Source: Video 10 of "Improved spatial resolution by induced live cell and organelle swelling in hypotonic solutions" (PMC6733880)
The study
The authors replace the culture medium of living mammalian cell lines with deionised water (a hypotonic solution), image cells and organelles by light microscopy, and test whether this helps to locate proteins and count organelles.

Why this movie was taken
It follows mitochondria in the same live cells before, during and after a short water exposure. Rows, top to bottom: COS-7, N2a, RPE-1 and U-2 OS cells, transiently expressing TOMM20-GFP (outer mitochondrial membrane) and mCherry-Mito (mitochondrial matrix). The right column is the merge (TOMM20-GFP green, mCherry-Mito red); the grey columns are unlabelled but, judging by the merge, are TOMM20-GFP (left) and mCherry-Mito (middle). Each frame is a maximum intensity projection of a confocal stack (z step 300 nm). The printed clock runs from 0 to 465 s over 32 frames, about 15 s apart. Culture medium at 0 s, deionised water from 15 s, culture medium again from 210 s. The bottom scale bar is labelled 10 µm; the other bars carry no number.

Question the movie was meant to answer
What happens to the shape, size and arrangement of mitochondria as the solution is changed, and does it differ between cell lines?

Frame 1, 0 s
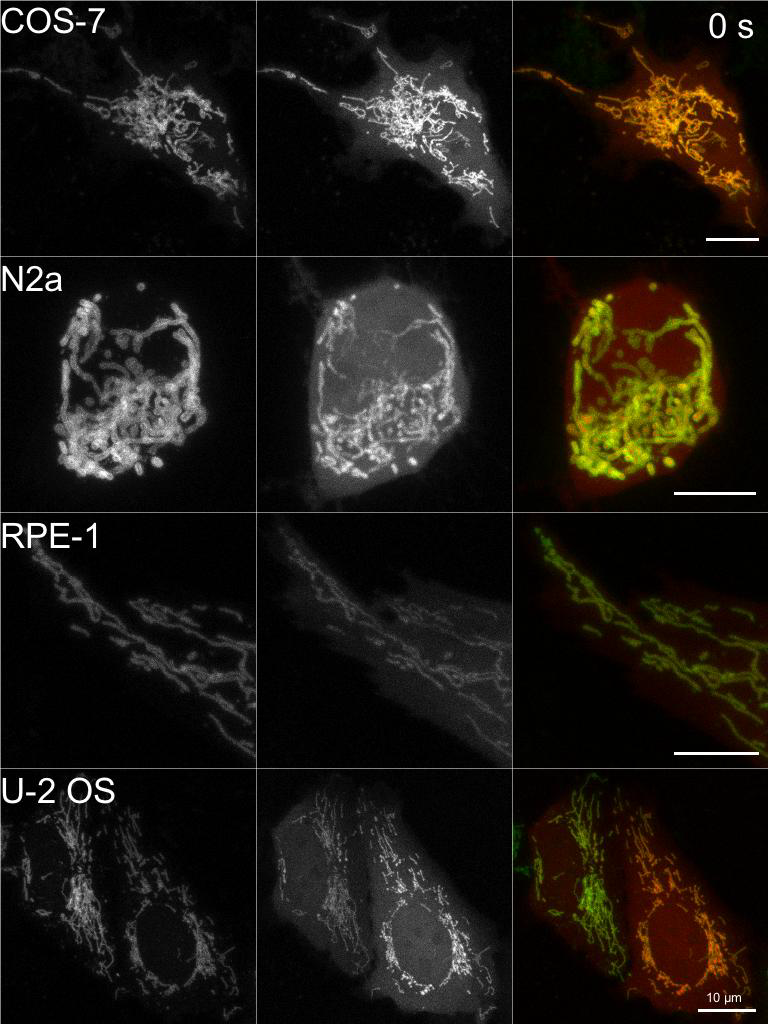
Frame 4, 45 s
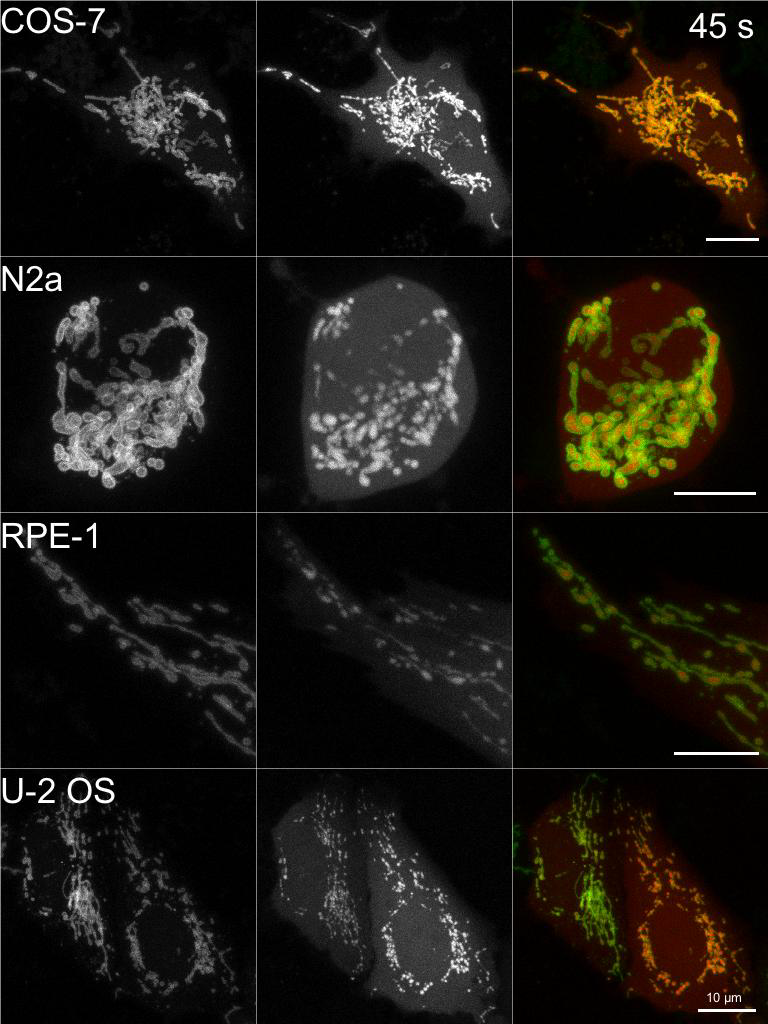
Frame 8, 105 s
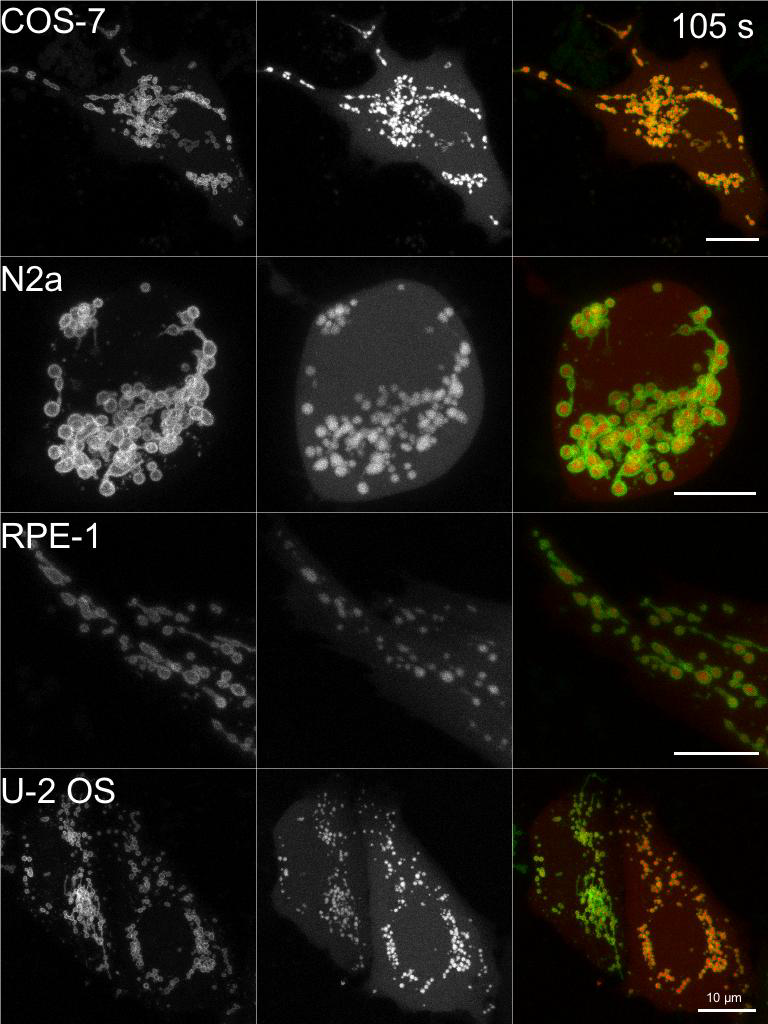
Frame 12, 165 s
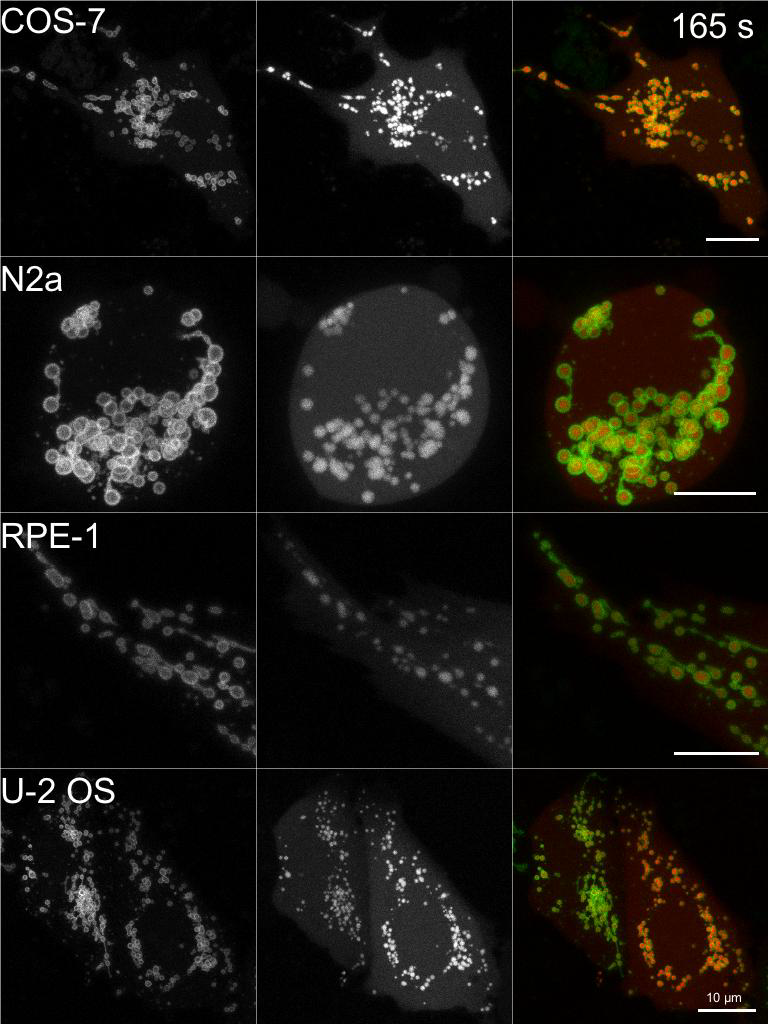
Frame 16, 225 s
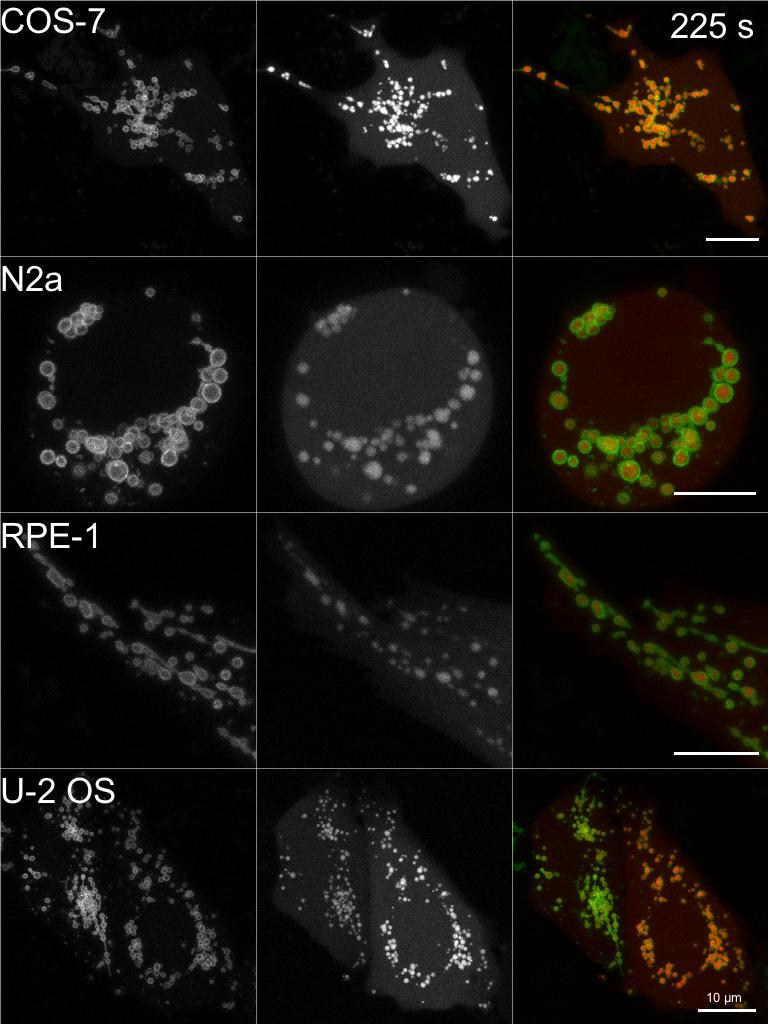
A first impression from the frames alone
The matrix breaks into beads before the outer membrane loses its tubular outline. Seen: by 30-45 s mCherry-Mito sits in separate ovals, while TOMM20 still draws many continuous tubules; the outer membrane becomes rings and teardrops mostly between 60 and 105 s. Known: the inner membrane has folded reserve area and the outer membrane has little. Inference: the matrix may partition, or drain out of thinning necks, inside an outer membrane that is still intact, making a transient state of several matrix compartments in one outer tube. This resembles inner-membrane constriction ahead of fission, but would be driven by osmotic tension.

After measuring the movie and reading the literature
Mitochondria bead in water; one bridge looks emptied
When cells are put in water, the inside of mitochondria gathers into beads mostly in step with the outer membrane, although in one cell at least one outer-membrane bridge between beads lost more of its contents than its width predicts.

The claim that the matrix breaks up before the outer membrane fails its own timing test: no row shows a reliable order. In the isolated RPE-1 tubule the two labels bulge at the same positions in the same frame and their necks deepen together. In N2a the outer membrane is already pearled at 45 s, and duplicated frames limit that cell to 30 s sampling. The visible part is right: by 45 s matrix ovals lie under a more continuous TOMM20 outline, and Video 3 repeats it.

Geometry accounts for most of this. A lumen label falls with cross-section and a membrane label with circumference. Simulated projections of a tube narrowing from 1.3 to 0.3 um lose 18-fold of the first but 2.6-fold of the second, so a matrix that fills a pearled tube looks broken inside an outline that looks whole.

A smaller effect may remain. An automatic count finds wide, matrix-empty bridges between two beads only in N2a: two, two, one, one, one and one at 45-210 s, none before or after water. RPE-1, COS-7 and U-2 OS have none; Video 3 has them in 2 of 12 frames. The N2a bridge holds 15-21% of the expected matrix at 105 s if its bar means 10 um, 31-43% if 5 um. Fig. 3e favours the smaller scale. At equal outer width, matrix falls in N2a and RPE-1 while TOMM20 does not, and recovers in medium, but U-2 OS rises and Video 3 barely changes. That test compares different objects over time. Of four traced tubules only one supports emptying, and it may be a bundle: parallel tubules lay there at 15 s.

What is seen is beading, reversal and one or two matrix-poor N2a bridges. Withdrawal of inner membrane, partition of the matrix and osmotic tension as cause are untested; they need an inner-membrane label at 1-2 s and bleaching of one bead.

The paper's figures show end-points or single labels, and I found no statement on order or bridges. Cho and colleagues already described matrix constriction without outer-membrane change; water as the trigger is all that could be new. If outer bridges are common, counting matrix beads would overcount mitochondria, but this is inference from one cell.

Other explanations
1. Bundle of thin necks projected as one wide bridge: parallel tubules at 15 s and double-peaked profiles at 45-75 s in the N2a arc. Not excluded, about 35% for that bridge. 2. Selection in the fixed-width test: pixels in one width class belong to different objects at different times (original tubules before, necks in water), so the fall is not tracked emptying; mask width is also near resolution. Not excluded, serious for RPE-1. 3. Wrong scale: bars in three rows are unnumbered. The paper's Fig. 3e has N2a diameters about 0.35 um before and 0.9 um after 5 min, which suits a 5 um bar better than the 10 um I first assumed; then the bridge is about 0.25 um and filling at 105 s is 0.31-0.43, not 0.15-0.21. 4. Bleaching: neighbouring bead nearly constant and signal returns in medium. Rejected for N2a. 5. Cytosolic background and display contrast: subtracted; they add to the impression. 6. Fission: not tested; reversal argues against needing it. 7. Matrix leak: beads retain signal, unlikely.

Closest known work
PMC5472732 (Cho 2017; opened), nearest: matrix beads (CoMIC) while a subset of Tom20-GFP neither constricts nor bulges; reversible, linked to Ca2+/K+ and bulging, with greater matrix-outer distance at constrictions. Same: matrix constriction dissociated from the outer membrane, with similar labels. Differs: spontaneous or Ca2+-driven in neurons and 293T cells, not water. PMC10998583 (Liu 2024; opened): force-pulled and spontaneous outer-membrane tubules without matrix (18.95% of tubulations). Differs: extruded tubules, not emptied bridges. PMC13627768 (pearling review; opened): osmotic tension and pearling; warns that single-label contours do not show both membranes continuous. PMC12211560 (passages opened): inner/outer area model; no water shock in those passages. PMC6733880: source. Left as new: at most, that plain water swelling can give one or two such bridges in one N2a cell.

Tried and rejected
Checks counted printed labels as TOMM20; replaced by masked checks. Filled-tube fits give nonsense for thin RPE-1 necks. My earlier statements that the N2a bridge stays at constant 0.7 um to 165 s and that RPE-1 shares the effect are withdrawn: the 135 s trace in a check left the bridge (that script then crashed), the 165 s fit is unconstrained, and RPE-1 has 0 qualifying bridges. Ring sizing in a check hit its lower limit and is unusable.

